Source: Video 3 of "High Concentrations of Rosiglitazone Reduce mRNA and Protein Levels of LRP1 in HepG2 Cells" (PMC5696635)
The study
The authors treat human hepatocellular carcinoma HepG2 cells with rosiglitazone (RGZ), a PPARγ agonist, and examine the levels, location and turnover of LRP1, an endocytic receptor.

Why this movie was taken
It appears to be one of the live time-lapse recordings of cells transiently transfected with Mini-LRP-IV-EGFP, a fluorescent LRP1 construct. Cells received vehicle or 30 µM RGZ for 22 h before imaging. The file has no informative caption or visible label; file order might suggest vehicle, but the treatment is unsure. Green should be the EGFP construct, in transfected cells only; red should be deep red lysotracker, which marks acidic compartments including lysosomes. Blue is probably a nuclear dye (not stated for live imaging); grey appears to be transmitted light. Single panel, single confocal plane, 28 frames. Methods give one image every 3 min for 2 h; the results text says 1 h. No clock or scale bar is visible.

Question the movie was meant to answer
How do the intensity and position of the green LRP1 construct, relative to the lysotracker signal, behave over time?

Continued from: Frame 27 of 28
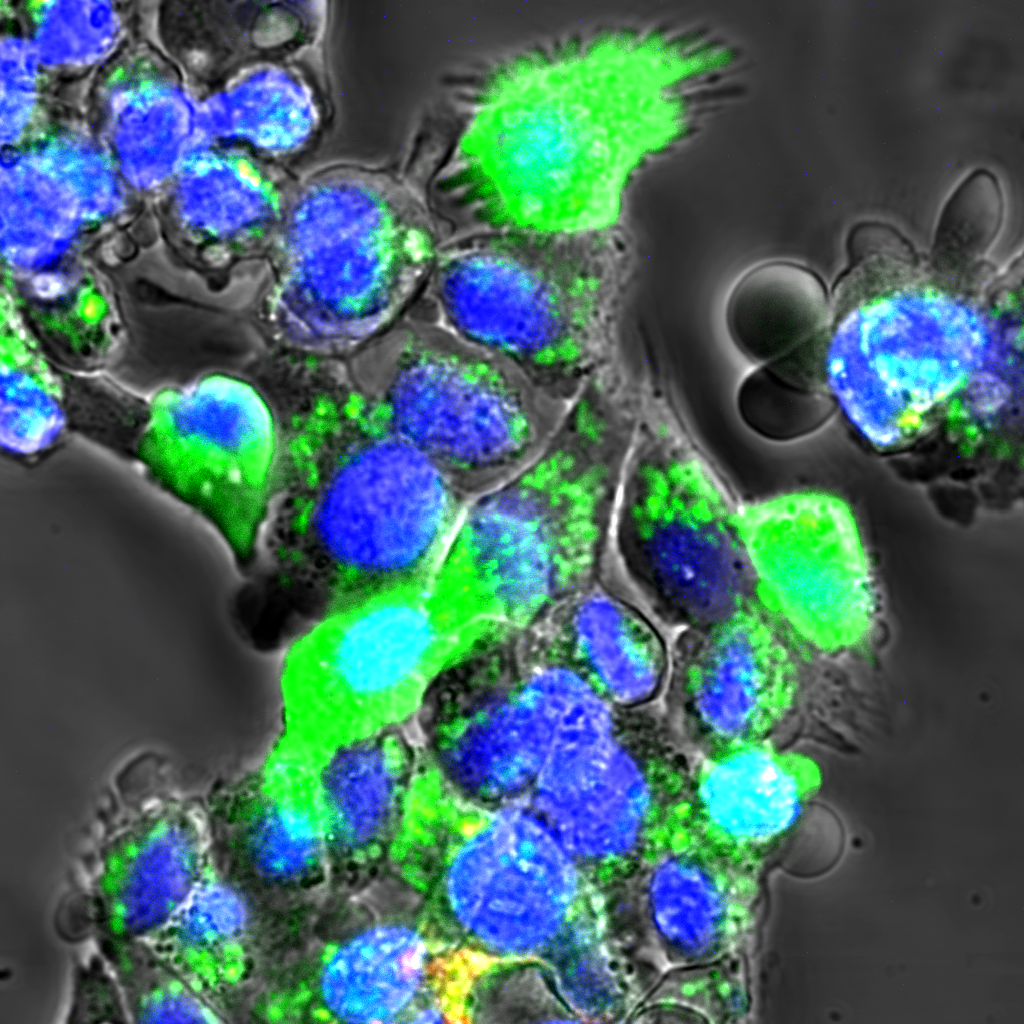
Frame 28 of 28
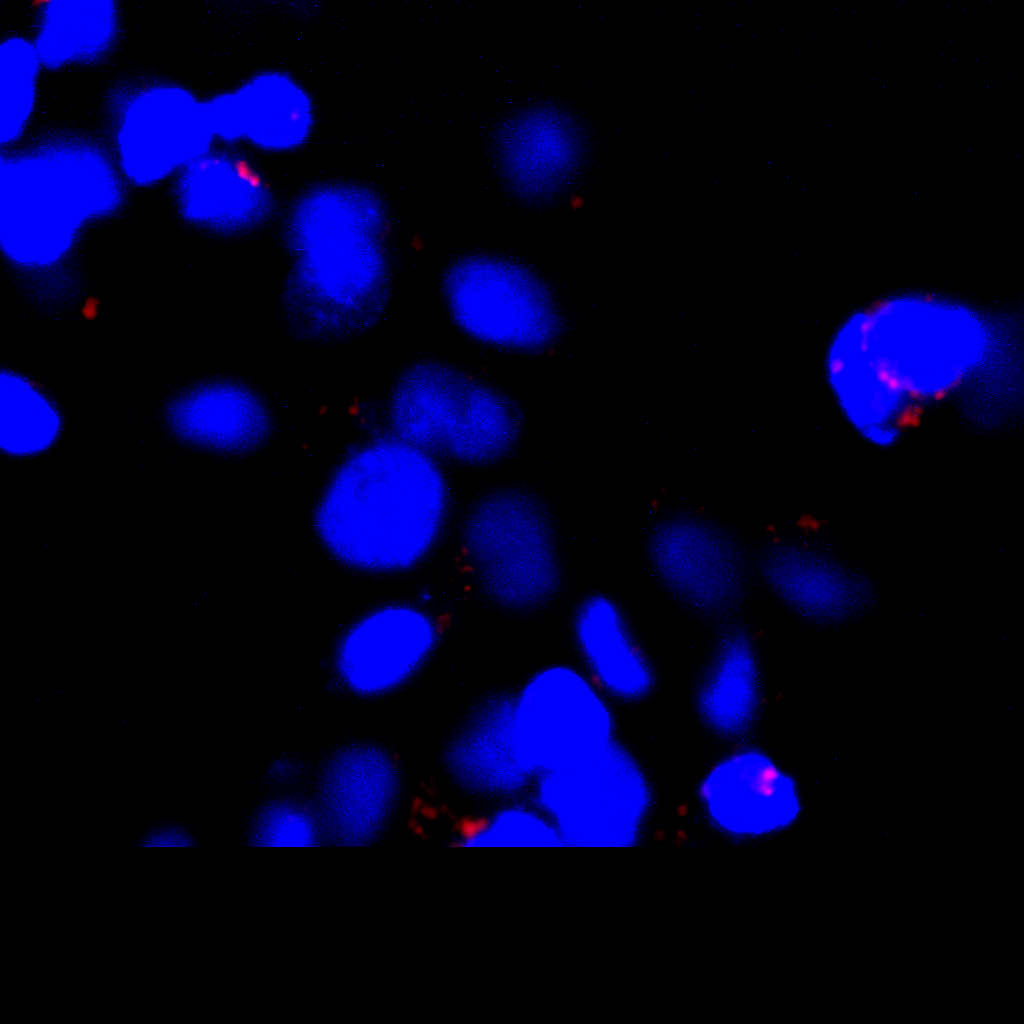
The cells have not lost LRP1 here: the EGFP and transmitted-light signals vanish together and the scan stops about four fifths of the way down, so acquisition was almost certainly interrupted. Nuclei keep their positions and the central nuclei stay slackened and overlapping, so the island did not rearrange. Blebs and construct cannot be followed.

With EGFP absent, sparse acidic organelles show that some cells still hold proton gradients. Lysotracker puncta remain between the binucleate cell's nuclei, over the dying cell's nucleus and in neighbours without construct. They cover only about a twentieth of the area they covered at the start, with nothing now masking them, so the lysotracker loss was real; overlap with green-channel signal hid only part of what remained. The dying cell's nuclear signal is still one body of ordinary size, but it is too saturated to show condensation or fragmentation, so its mode of death remains open.

Expressing cells show only a few puncta, and the wedge-shaped cell none clearly. After so much dye loss, this scarcity cannot show that construct lies outside lysosomes. The movie ends without demonstrating lysosomal delivery, which near-saturated EGFP could hide, or a treatment effect.

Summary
In hepatocytes, LRP1 matures through the ER and Golgi, then shuttles between plasma membrane and endosomes; most recycles and some is degraded in lysosomes. Here, about five HepG2 cells hold abundant LRP1-EGFP construct, probably largely in the ER. It stays bright through frame 27, while cell shape changes far more. At the methods' 3-minute interval (uncertain; no clock), an already rounded expressing cell blebs by frame 5 (12 min). The binucleate cell, without construct, retracts by frame 9 (24 min) and carries a large bleb by frame 17 (48 min). Untransfected cells in the upper island part from about frame 9 and round up by frame 17. The central expressing cell draws in its edge over frames 10–13, then resorbs its bleb by frame 16 without respreading. Retraction and blebbing reach more cells by frames 23–27 (66–78 min), consistent with contractility overcoming adhesion and cortex strength. Acidic puncta lose lysotracker and gain green-channel signal from the first steps, in untransfected cells too; lysotracker area falls by over 90%, with one lower-edge cluster recovering after frame 15. Frame 28 is an incomplete acquisition, with surviving lysotracker puncta showing some acidity remains.

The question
The movie answers only partly. Construct intensity shows no clear fall in most cells, but they are near saturation. In the wedge-shaped cell, the least saturated, mean signal rises by about a quarter from frame 3 to 27 as its area shrinks by about a third, so retraction concentrates it. Construct fills the cytoplasm throughout, without visible transfer into lysosomes. In frame 1, while the dye is intact, acidic organelles cover only about 4–14% of the EGFP area, and diffuse EGFP would overlap any organelle. The growing green-channel signal in puncta also occurs in neighbours without visible construct, so it is not evidence of receptor delivery. Frame 28 cannot settle this, because most lysotracker is gone by then. A companion recording of the study (Video 4, treatment also unlabelled) shows the same lysotracker loss, green gain in untransfected cells and blebbing; its dimmer expressing cells lose roughly half or more of their EGFP signal, which bleaching, focus or turnover could cause. Lysosomal turnover and any rosiglitazone effect remain unresolved.

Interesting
1. Untransfected cells gain green-channel signal in puncta (frames 1–27) at the sites where lysotracker fades. Dye photoconversion is the likeliest cause; red-emitting dyes can do this under imaging light [PMC11543600], though it was not tested for this dye here. Growing autofluorescence or low construct expression are less likely. The shift is clear, its cause probable. Image untransfected cells with and without lysotracker at several light doses, and measure emission spectra.

2. Blebs differ in content and fate. The dying cell's bleb is EGFP-filled, the central cell's is dim and reabsorbed, and the binucleate cell's persists. Perhaps ER-held construct enters blebs only when organelles do, and cortical repair decides recovery. Confidence is moderate for the differences, low for the mechanism. Co-image ER, cytosolic and actin markers, and inhibit ROCK or myosin II.

3. Retraction and blebbing spread among cells with and without construct, and Video 4's island blebs as well. This suggests stress shared by both recordings, possibly phototoxicity or culture conditions, with drug exposure not excluded. The spread is clear, the cause unknown. Compare unilluminated fields and vehicle or rosiglitazone at matched light doses, with caspase and membrane-permeability reporters.

